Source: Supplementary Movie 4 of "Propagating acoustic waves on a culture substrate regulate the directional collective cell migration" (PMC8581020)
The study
The authors grow NIH-3T3 mouse fibroblasts as a monolayer on half of a glass substrate in a PDMS chamber, lift away a PDMS block to expose the cell-free half, and send 14 MHz acoustic waves along the glass from a surface acoustic wave device beneath it. The wave travels parallel to the direction of migration into the free area. They vary the drive voltage (0 to 18 V) and examine migration, nuclei and actin.

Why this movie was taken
It follows the monolayer at 18 V, the highest voltage used, late in the 8 h experiment. Waves were applied from the moment the block was removed. Single panel, greyscale phase contrast, no fluorescent marker. In the first frame the monolayer is on the left and the cell-free area on the right; the wave direction is not marked. The printed clock (HH:MM) runs from 06:00 to 07:51; the methods state one image every 5 min. Scale bar 100 µm.

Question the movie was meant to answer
How do the cell monolayer and its edge behave between 6 and 8 h at the highest voltage?

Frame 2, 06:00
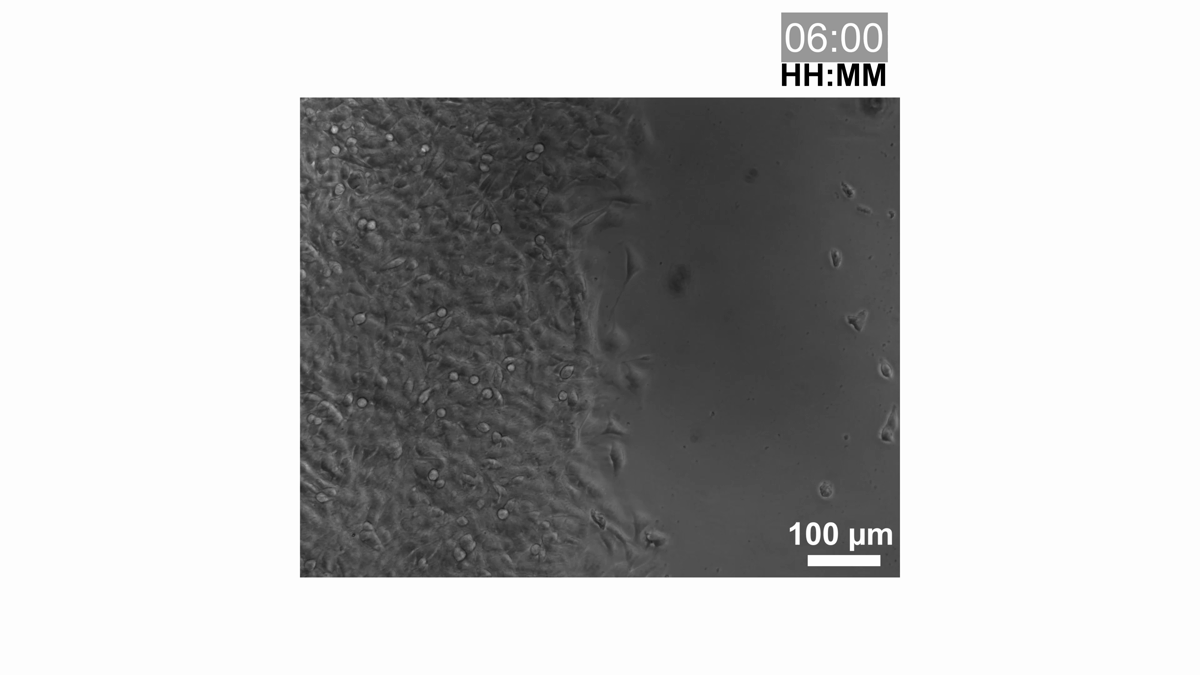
NIH-3T3 fibroblasts form a crowded sheet facing bare glass, and removal of the PDMS block six hours ago gave the edge cells free space to invade. In fibroblasts generally, Rac-driven actin polymerisation pushes out a lamellipodium, integrin adhesions grip the substrate, and myosin II pulls the rear forward. Contact inhibition of locomotion biases protrusion away from neighbours, and weak N-cadherin junctions let cells leave individually, unlike a tight epithelium. The experiment asks how sustained 14 MHz waves at the highest drive alter this balance of protrusion, adhesion and contraction; vibration, fluid streaming and heating could all contribute.

At 06:00 the sheet is still dense and largely continuous. Its margin is ragged: thin, spread cells fringe it, and several spindle-shaped or triangular ones sit just ahead with fine processes, so edge cells are attached and have probably been migrating. Some fringe cells lie along the border rather than pointing outward, so polarity is not uniform. Scattered round, phase-bright cells within the sheet could be in mitosis, or weakly attached or dying; one frame cannot separate these. The isolated cells far across the gap may be leftovers or belong to another population. Whether the edge is advancing, stalled or retreating needs later frames.

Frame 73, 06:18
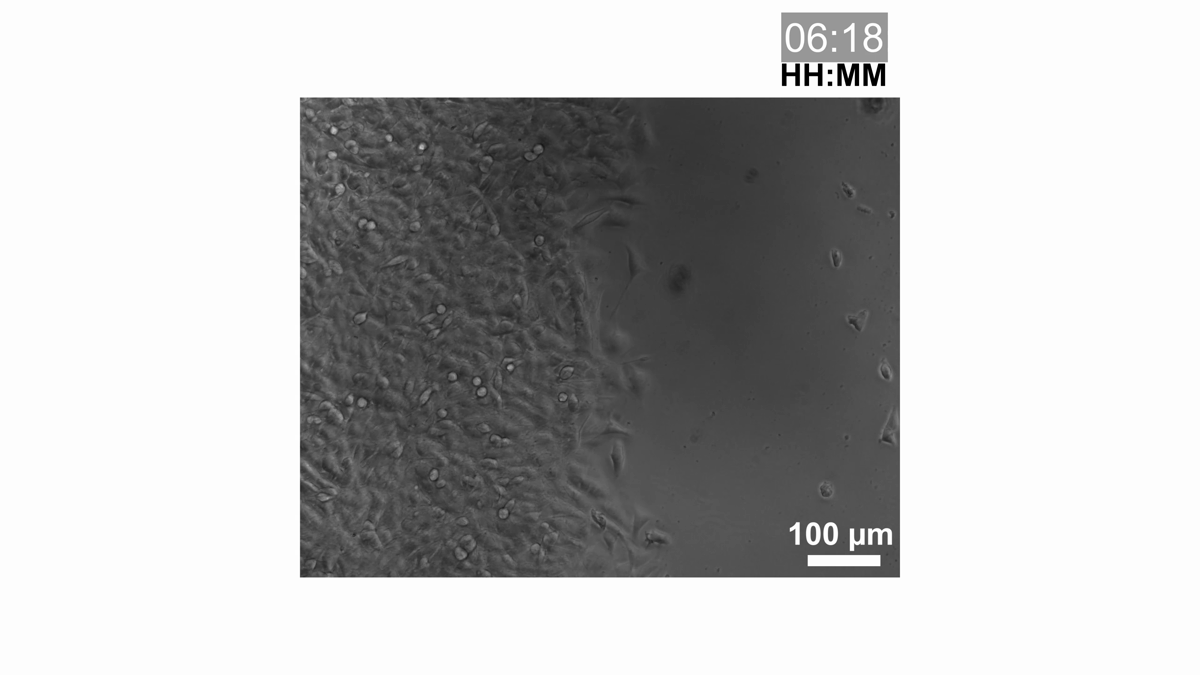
The front as a whole gains little ground in these 18 minutes, but at least one cell on it is still protruding. An elongated fringe cell beside the triangular one pushes its tip about 8 µm further over open glass, roughly 26 µm per hour, which fits actin-driven extension ahead of a body still held by adhesions. The triangular cell gains only about 1 µm, with its long trailing process still extended, and the spindle cell further along the edge stays put. NIH-3T3 cells commonly crawl tens of micrometres per hour, so one protruding tip is within the normal range; the short interval cannot yet separate slow migration from a stalled edge, or reveal an effect of the waves.

Behind the front the sheet stays continuous, with no sign of mass detachment. Some round cells shift, while others appear or are lost from view. That turnover could reflect mitotic rounding and respreading, or loosely attached cells moving over the layer; I see no clear division to decide. The isolated cells across the gap hold position, so they remain attached despite any streaming.

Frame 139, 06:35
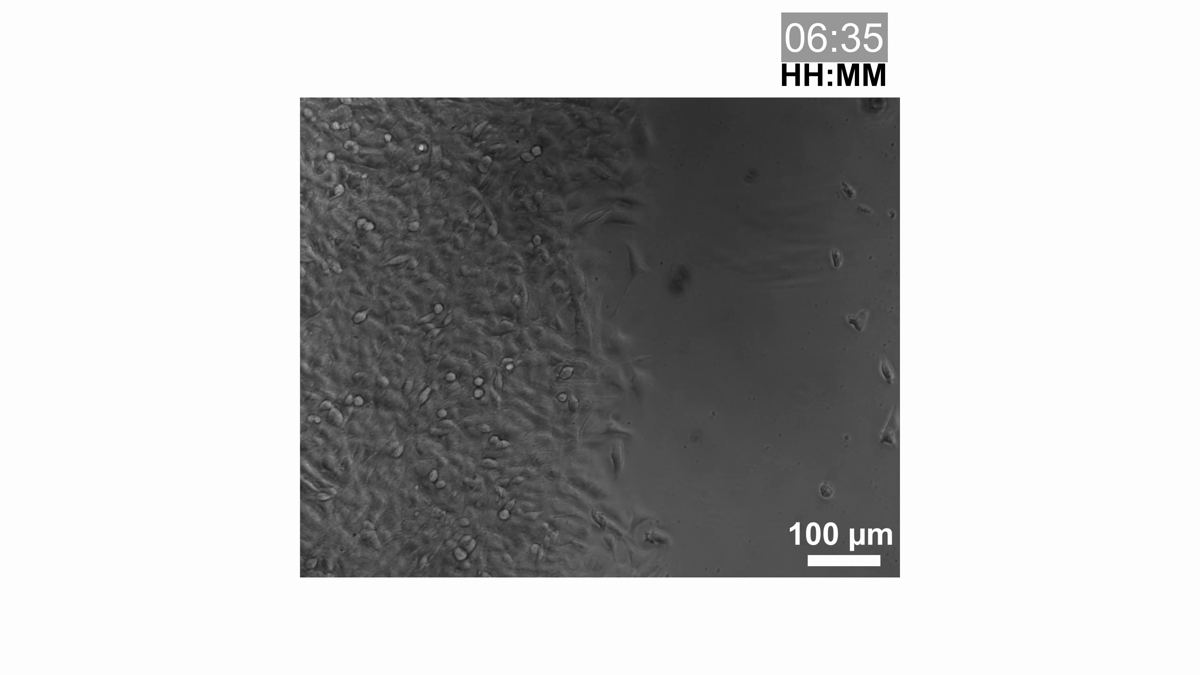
The leading edge is uneven: one cell keeps extending while the rest barely move. The elongated fringe cell pushes its tip another 7 µm outward, about 15 µm since 06:00, at much the same pace as before, and another fringe cell further along broadens a fan-shaped lamella. The triangular cell ahead of the sheet keeps its shape, position and long trailing process, gaining less than 1 µm. A cell this polarised but going nowhere is probably balanced between protrusion and a rear still held by adhesions, or its actin and adhesion turnover has slowed. At ordinary 3T3 speeds, 35 minutes should start to show displacement of cell bodies, so the front as a whole is very slow or stalled although protrusion has not ceased; nothing here ties this to the waves.

The sheet and the isolated cells stay attached. Many round cells and touching pairs persist, some shifting a few micrometres; cells that stay round this long may be loosely attached or unhealthy rather than dividing, but mitosis is not excluded. The faint streaks over the open glass appear abruptly, far ahead of the edge, and are probably out-of-focus material or an optical effect, not cell processes.

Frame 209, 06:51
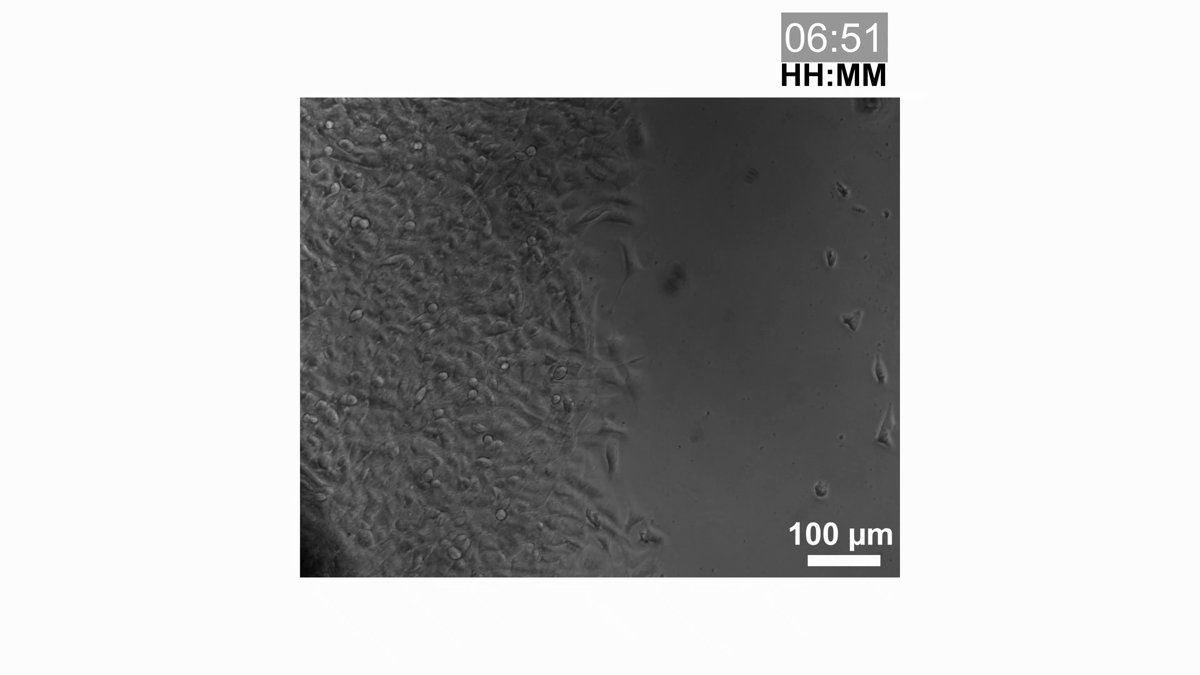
The last clear protrusion at the front comes to a stop in these 16 minutes. The elongated fringe cell extends its tip about 5 µm more by 06:43, some 19 µm in all since 06:00, and then gains nothing by 06:51. The whole field shifts about 7 µm toward the sheet, isolated cells included, so that common movement is drift. Set against the isolated cells, the triangular cell gains only about 1 µm here and 3 µm since 06:00, a few micrometres per hour. It keeps its polarised shape and long process, so adhesion without productive forward cycling remains likely.

Behind the edge, most round cells and touching pairs persist with no clear division or respreading, which makes brief mitotic rounding less likely for many of them.

A dark region, absent at 06:43, covers the rear corner of the sheet at 06:51, far too fast for migration. It could be a bubble or other out-of-focus object, or monolayer lifting off the glass; the cells beside it look unchanged, so I cannot yet call it detachment. The streaks over open glass have gone, confirming they were not cell processes.

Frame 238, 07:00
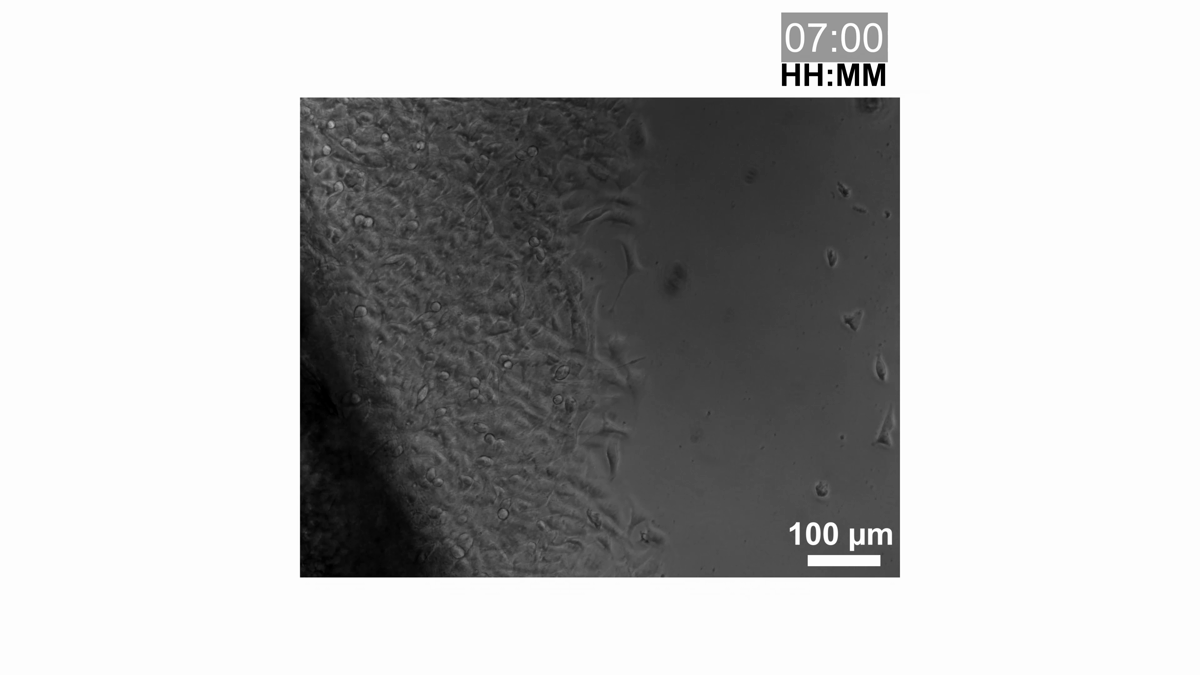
The rear of the monolayer is now probably coming off the glass as a connected sheet while the front stays attached. In the nine minutes between images the dark border moves roughly 130 µm into the sheet along the lower side, close to a millimetre per hour and tens of times faster than 3T3 crawling. Lifted, folded tissue would block light and leave the focal plane like this.

The cells near the dark border have moved about 3 µm toward the free edge relative to the isolated cells, and this falls to less than 1 µm at the fringe. That graded shift fits release of tension: once rear adhesions fail, the sheet recoils toward tissue still gripping the glass. The cells beside the zone are therefore now affected. A bubble remains possible, since it could darken the rear and distort apparent positions.

The front still gains no ground. If this is peeling, weakened adhesion from waves, heating or streaming could contribute, but dense NIH-3T3 sheets elsewhere also peel spontaneously from their edges, and disturbing the culture is enough to set it off (PMC13274700).

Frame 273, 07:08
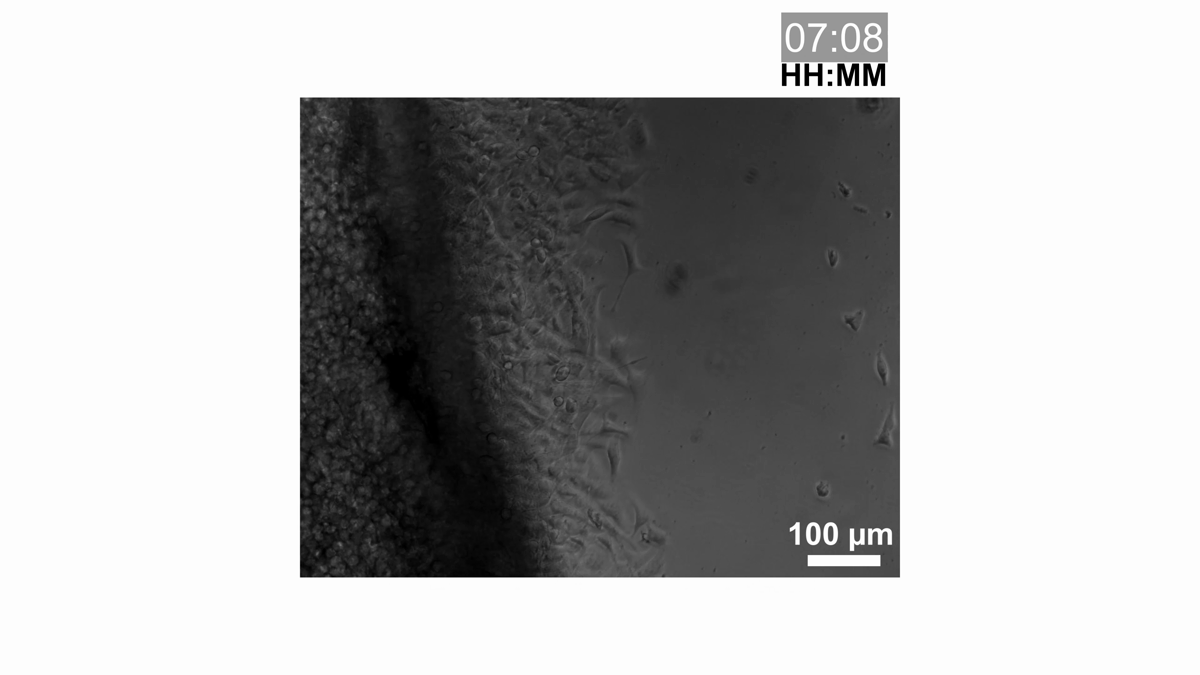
The detached rear of the monolayer now appears to be folding over tissue that still holds the glass. Since 07:00 the dark border has swept some 140–200 µm further into the sheet, at a millimetre per hour or more. A densely packed mass of small, rounded cells appears behind it, which makes a bubble much less likely. These cells have probably come from further back, losing their spread shape as their adhesions let go while cell-cell contacts and matrix hold them together. Stored tension would shorten such a flap, though detached NIH-3T3 sheets elsewhere shrink even when actin remodelling or ROCK is inhibited (PMC13274700), so active myosin pulling need not be the whole cause; streaming could also push it.

Several round cells stay visible within the dark band where they were at 07:00, and a touching pair can still be made out among the rounded mass behind it. The layer there is therefore still attached, shaded and overlain by tissue above it, so the dark border does not mark the detachment line. The sheet ahead recoils by little more than 1 µm near the border and not measurably beyond.

The fringe, triangular and isolated cells remain attached and stationary. Nothing here isolates the waves as the cause.

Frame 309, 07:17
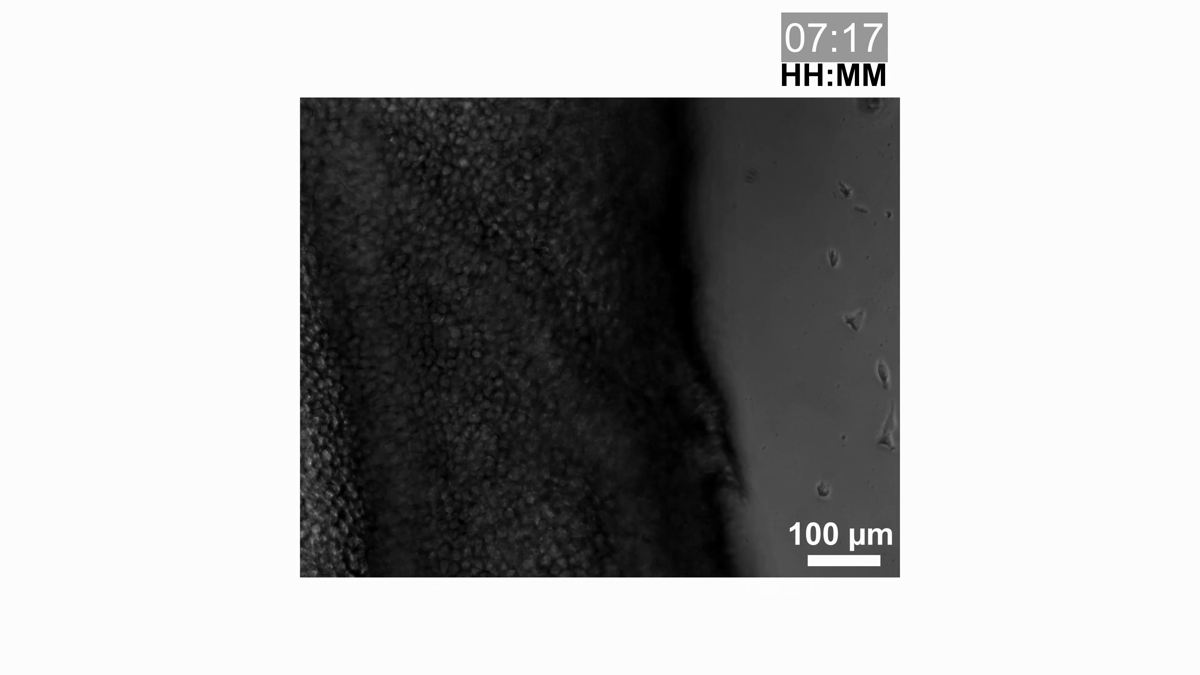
The detached fibroblast sheet has now swept over the old leading edge and onto open glass as one connected mass. Its border lies about 250–340 µm further on than at 07:08, well beyond where the fringe cells sat. That is about two millimetres per hour, so this is passive tissue movement, not migration. New images come only every eight to nine minutes, so I cannot say whether the flap slid steadily or jumped.

Small, rounded, tightly packed cells now overlie the former sheet area, consistent with lost spreading and with a tissue kept whole by cell-cell contacts and matrix. Contraction alone should pull tissue toward its anchored front, not past it, so the flap probably folded over or was carried by flow, possibly acoustic streaming.

The fringe and triangular cells can no longer be picked out individually, but a faint imprint of the old sheet persists at its former position both behind and along the old edge, so much of it is probably buried and still attached rather than torn away. The isolated cells keep their positions and shapes, which excludes a shift of the field and shows that adhesion there still holds.

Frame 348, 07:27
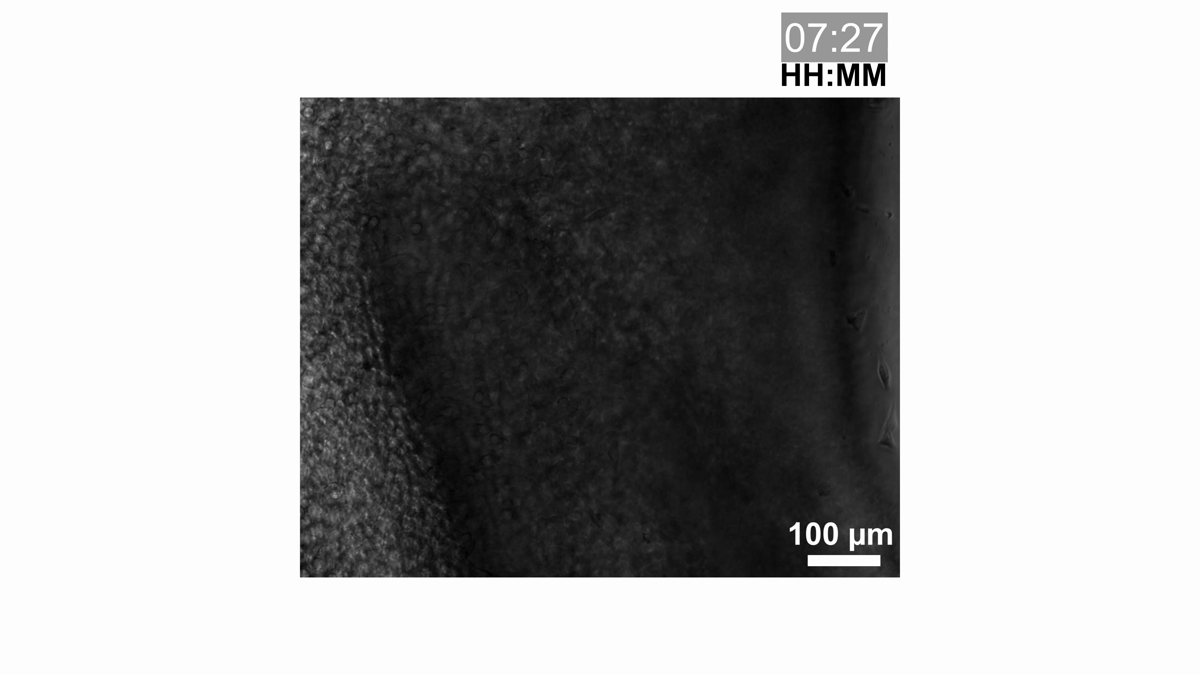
The detached fibroblast sheet moves further over open glass, still as connected tissue and still passively. By 07:27 its border lies about 200–240 µm beyond its 07:17 position, far too fast for crawling.

The cells beneath now show where the tissue is. Several isolated cells, including a triangular one, remain faintly visible through its dark margin, with unchanged positions and similar shapes. Further back, at least two elongated cells of the old fringe, some round cells and a touching pair from the old rear can again be made out through the flap within a few micrometres of their earlier places. The sheet is therefore passing above a layer whose integrin adhesions still hold, rather than scraping along the glass; these fringe cells were buried, not torn away. Blurring of the cells in the middle of the sheet fits tissue lifted above the focal plane.

Behind, the zone of small, rounded, crowded cells widens and its border moves forward about 80–160 µm, probably as the folded sheet shifts and retracts. Its cohesion suggests cell contacts and matrix outlast substrate adhesion. Flow, possibly acoustic streaming, probably helps carry the flap, but recoil or unfolding could contribute.

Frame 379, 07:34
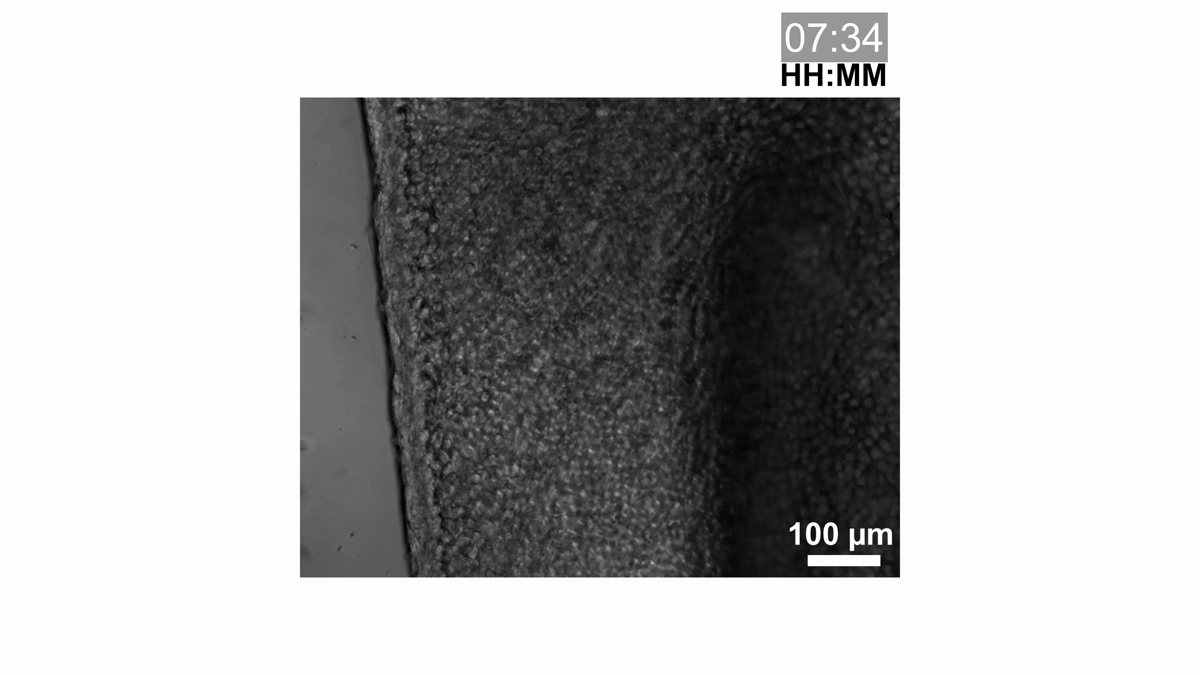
The fibroblast sheet has now peeled off the glass along its rear, leaving a strip about 90–150 µm wide nearly bare where monolayer stood at 06:00. The touching pair of round cells that still held there at 07:27 has gone, so the lower layer itself failed in these seven minutes. Cells and their matrix come away together, with only specks left behind, so cohesion within the tissue exceeds its grip on the substrate there. The new rear margin is smooth, thick and nearly straight, unlike the ragged, spread migrating front. It is probably a fold crest or curled rim, though a free rear edge cannot be excluded.

In front of it, the zone of rounded, crowded cells widens as its border moves some 350–480 µm in seven minutes, again passive movement. A faint imprint of the old sheet, including at least one round cell, is still within about 10 µm of its earlier place through the middle of the field and along the old edge, which favours an attached lower layer beneath a sliding flap.

The isolated cells are now hidden under the advancing tissue, so their fate is unknown. Recoil and flow could both contribute, and the waves' role remains unproven.

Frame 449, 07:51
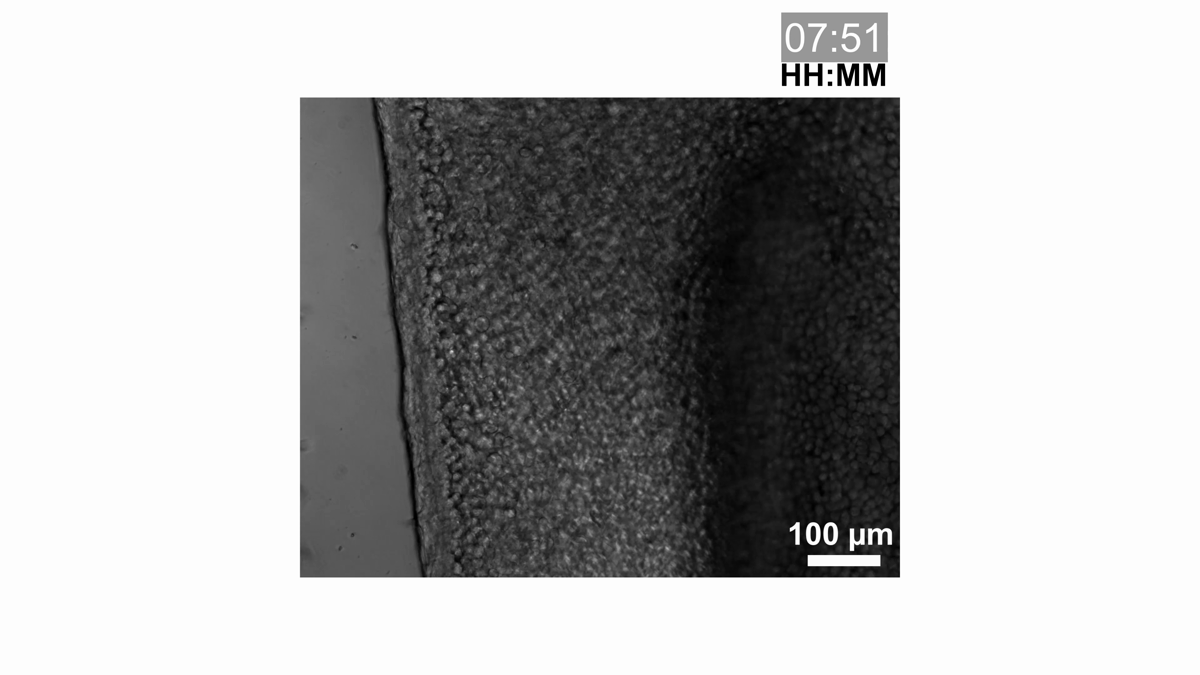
The fibroblast flap has largely stopped collapsing and now drifts forward over an old layer that still seems to hold. The rear margin advances about 12 µm by 07:43 and 5 µm more by 07:51, slowing from roughly 80 to 35 µm per hour, while specks on the bare glass stay put, so this is not field drift. Speed alone no longer excludes crawling, but the rim stays smooth, with no visible lamellipodia or spread cells. The packed cells across the whole flap move with it by nearly the same amount, 15–19 µm, and also slightly along the edge, so this is mostly sliding with little further shortening; late recoil or gentle flow is more likely than crawling.

The row of rounded cells just inside the rim travels with it, so those cells are not anchored. Beneath the flap, a faint imprint of the old sheet and edge stays within a few micrometres of its 07:34 place, so that layer is probably still attached. Over the former open glass, packed cells become sharper beyond the dark ridge, perhaps because tissue is settling into focus.

Cell-cell cohesion persists, and no respreading is visible. Thus the late behaviour is peeling and folding, not edge migration; this movie alone cannot assign the cause to waves, heating or crowding.

